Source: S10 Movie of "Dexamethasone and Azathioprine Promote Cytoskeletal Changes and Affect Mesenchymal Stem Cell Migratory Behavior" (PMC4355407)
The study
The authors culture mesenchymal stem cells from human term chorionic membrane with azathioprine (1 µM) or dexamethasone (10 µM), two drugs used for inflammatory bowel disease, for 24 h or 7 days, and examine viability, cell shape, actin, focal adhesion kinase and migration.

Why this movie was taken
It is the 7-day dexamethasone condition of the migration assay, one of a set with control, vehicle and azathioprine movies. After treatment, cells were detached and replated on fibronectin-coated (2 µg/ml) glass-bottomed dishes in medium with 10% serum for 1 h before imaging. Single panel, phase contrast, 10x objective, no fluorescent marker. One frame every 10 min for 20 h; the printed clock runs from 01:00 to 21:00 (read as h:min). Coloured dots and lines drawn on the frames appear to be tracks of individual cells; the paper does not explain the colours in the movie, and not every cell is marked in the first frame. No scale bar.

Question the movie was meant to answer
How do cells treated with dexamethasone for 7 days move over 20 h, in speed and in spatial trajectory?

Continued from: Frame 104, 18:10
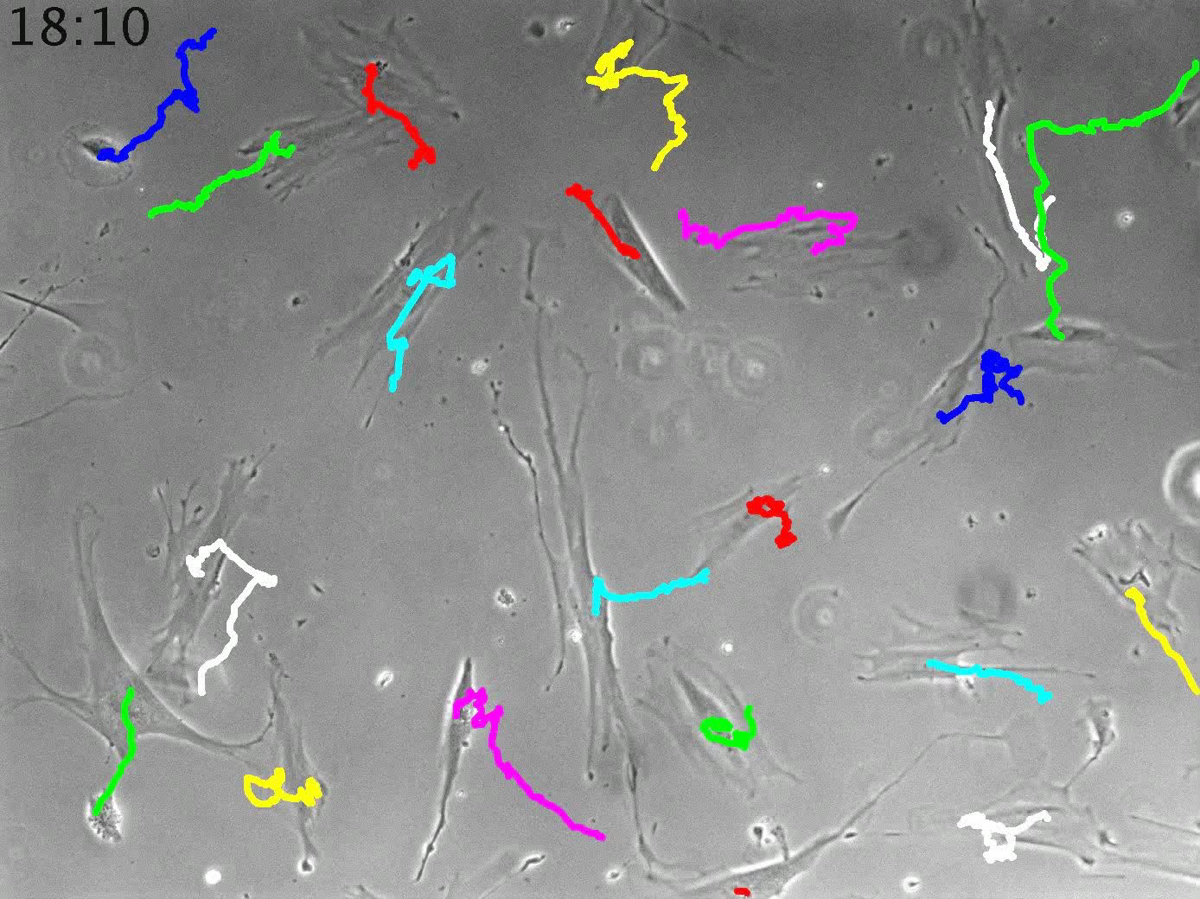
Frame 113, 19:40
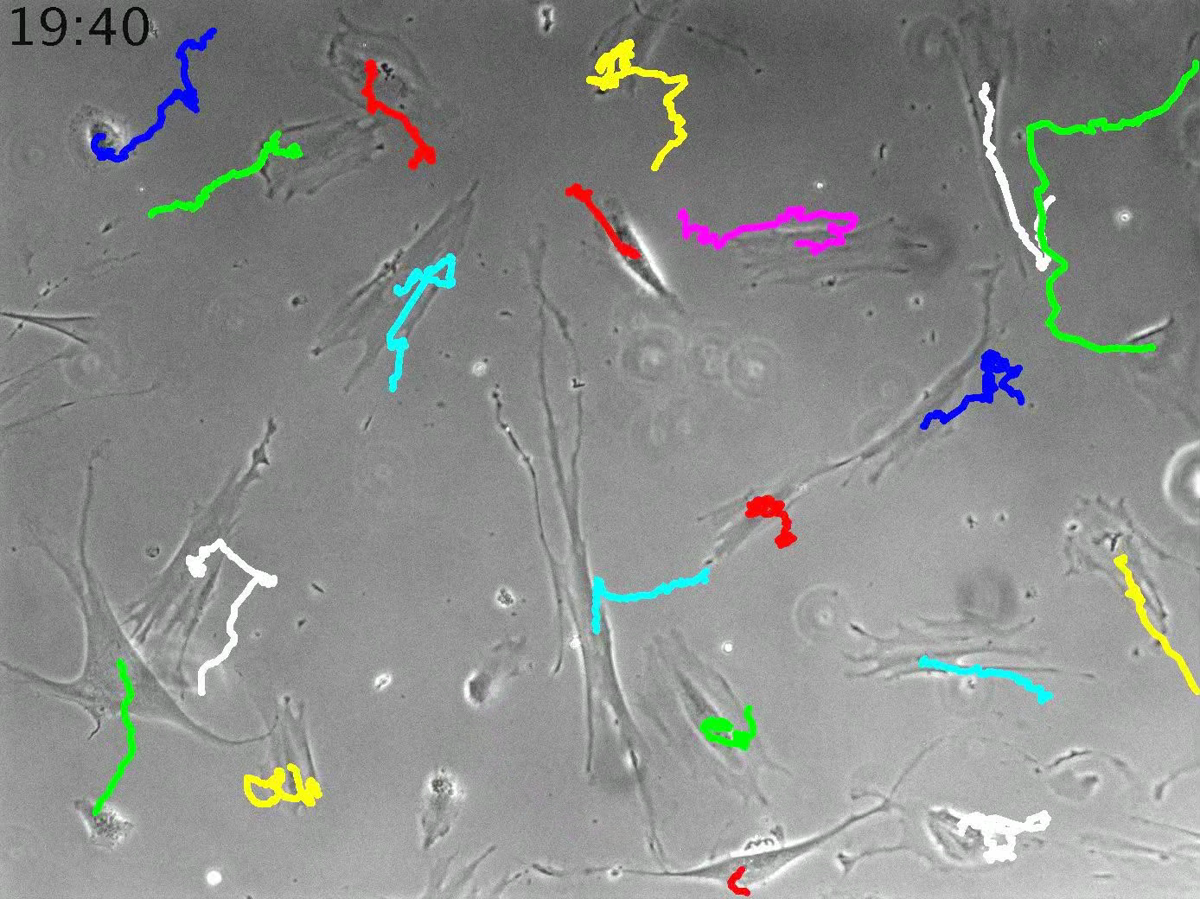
The former "bottom cell", a long-stalled spindle, now divides, so a week in dexamethasone has not blocked mitosis in every cell. It thickens at 18:20, and at 18:30–18:40 it is a phase-bright ball held by thin fibres at both ends, as expected when cortical tension rises and most adhesions disassemble. A dark bar across the ball at 18:40 is probably the metaphase plate, so the spindle already lies along the old cell axis. By 18:50 a furrow pinches the cell in two; the daughters flatten at once, stay joined by a thin bridge until 19:20 and are separate by 19:30. The upper daughter spreads a lamella away from its sister. Retained fibres may have oriented the spindle, but other cells can keep their long axis as a cortical pattern set during rounding, without adhesion cues (PMC7521479).

The bright companion in the lower-left corner puts out a thin lamella by 19:40, which supports a true division there too.

The upper-right green-tracked cell turns sharply and runs along its stretched axis, shortening as it goes, so that elongation set up its next direction. The right-hand blue-tracked cell's long process reaches the flat cell's small former neighbour by 18:40, but its body scarcely advances, probably held by its anchored tail.

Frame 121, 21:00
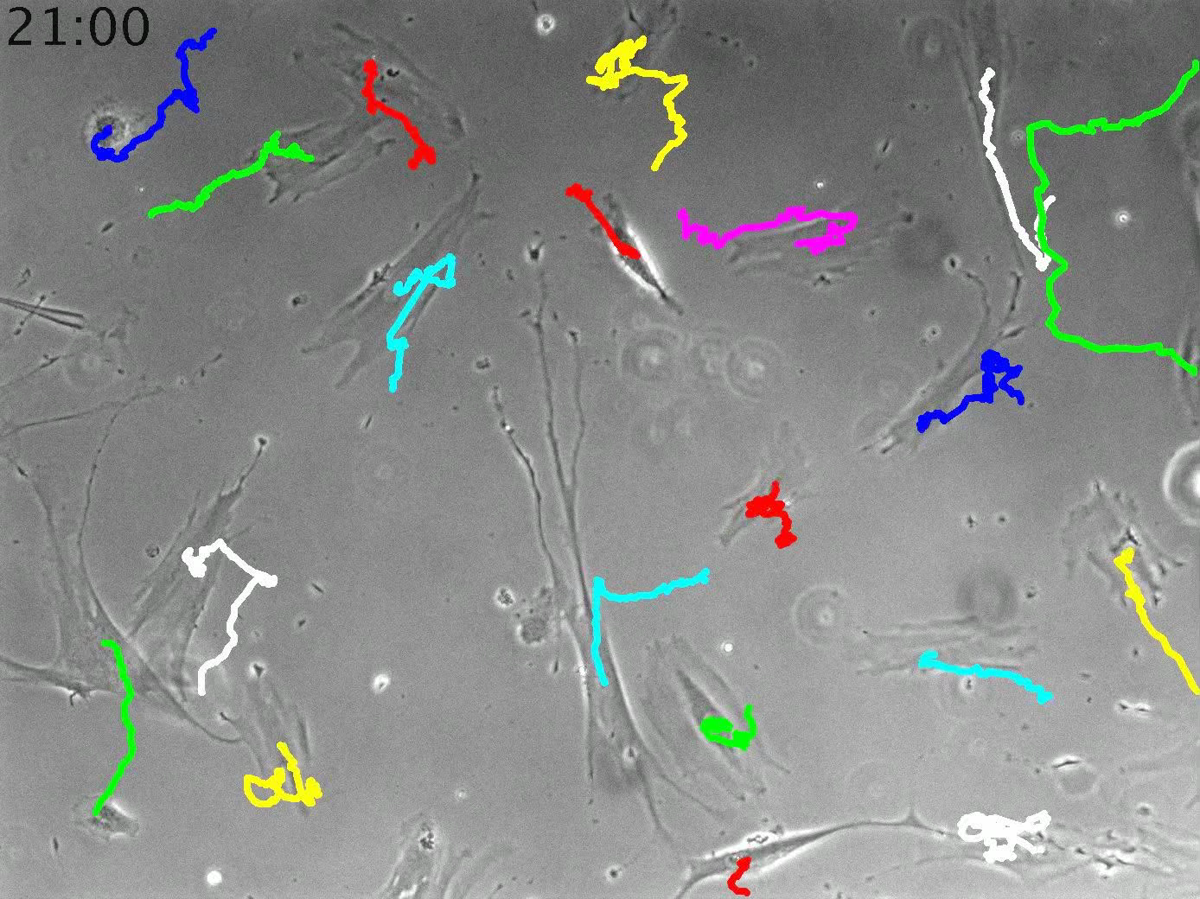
The division is now confirmed by two viable daughters crawling apart along its axis. The lower one flattens and lengthens as it moves away, and the upper one, still compact and granular, reaches the side of the flat cell. Newly rebuilt adhesions are probably turning the division axis into a first direction of travel. The lower-left companion has also flattened behind a thin lamella, so that earlier division most likely gave two living daughters, one of which spread hours after the other.

The contact between the right-hand blue-tracked cell and its small neighbour is brief: it thins to a strand by 19:50–20:00, and a gap is open by 20:10. Contact-triggered retraction is plausible, but tension could also have pulled them apart. The bottom red-tracked cell likewise reels in its long tail while its opposite process reaches the lower-right white-tracked cell, yet its body barely advances. The flat cell now slides lengthwise between its arms instead of sideways.

Only a few cells, such as the green-tracked one leaving at upper right, still cover ground. After 20 h, paths mix long stalls, brief steps and reversals; the vehicle and untreated movies of the set end with similarly mixed tracks, so this mixture alone is not a mark of dexamethasone.

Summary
Migration here depends on adhesion and contraction working out of step: actin builds processes, fibronectin adhesions hold them, and myosin tension (inferred, not imaged) moves the body only when one side lets go. From 01:00 to about 03:30, cells mostly spread and reshaped, and several round ones flattened late, one of them only by 06:00. The fan cell's rear released at 02:20–02:30, giving one abrupt step. From about 04:50, some cells polarized, and a few, such as the bottom cell, travelled for hours before stalling.

Most cells then alternated stalls, steps and turns. The triangular trio member stayed anchored until after 13:10, then slid along its own corner process. The flat cell drifted sideways between two long arms, and later lengthwise. Contacts slowed or preceded separation of some cells, without a consistent response. The bottom cell rounded at 18:30–18:40, cleaved by 18:50, and its daughters parted by 19:30 and crawled apart. The lower-left cell most likely divided at about 15:00; one daughter spread within 20 minutes, the other only after about 19:00.

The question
The movie answers partly. Most treated cells move slowly and intermittently: after 20 h, many end within about one or two cell lengths of their start, while protrusions change in minutes. Trajectories vary widely and share no strong common direction. At 21:00, some tracks are tight tangles (lower-right white, the green late spreader), some turn or reverse, and one runs far: the upper-right green cell gets about a quarter of the field width from its entry point. Without a scale bar, speed in micrometres per hour cannot be given.

If magnification is the same throughout the set, colour-tracked cells reached a median greatest distance from their start of about 11% of the field width here (13 cells), against 8% in dexamethasone vehicle (15), 9% untreated (10) and 10% after 24 h of dexamethasone (17). The ranges overlap and no difference in distance was clear. One field per condition, with white tracks left out, gives no sign that treated cells roam less, but cannot exclude a modest effect on speed or persistence.

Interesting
1. The bottom cell's daughters separated along the mother's former long axis. Retained fibres may preserve polarity through mitosis, but other cells can store the axis as a cortical pattern set by their shape while rounding (PMC7521479). The division is clear; the mechanism is a guess from one cell. Test: image labelled tubulin, actin and LGN on micropatterns, and cut the fibres by laser.

2. Long arms can anchor, guide or brake: the triangle later moved along its corner process, whereas the flat cell drifted sideways to its arms, and the lower-left white-tracked cell lost a long process at its new front at 13:10. Adhesion balance may decide which. The behaviour is well seen, the cause only plausible. Test: combine paxillin imaging and traction-force microscopy with laser cutting of single arms, treated versus vehicle.

3. Retracting cells repeatedly left specks on fibronectin. These could be torn adhesion remnants or migrasome-like structures, which form by local swelling of retraction fibres with tetraspanin 4 (PMC9950420), and might mark paths for other cells. Their deposition is fairly certain, their identity unknown. Test: label membrane, integrin and tetraspanin 4, count specks per retraction across treatments, and track cells meeting old trails.

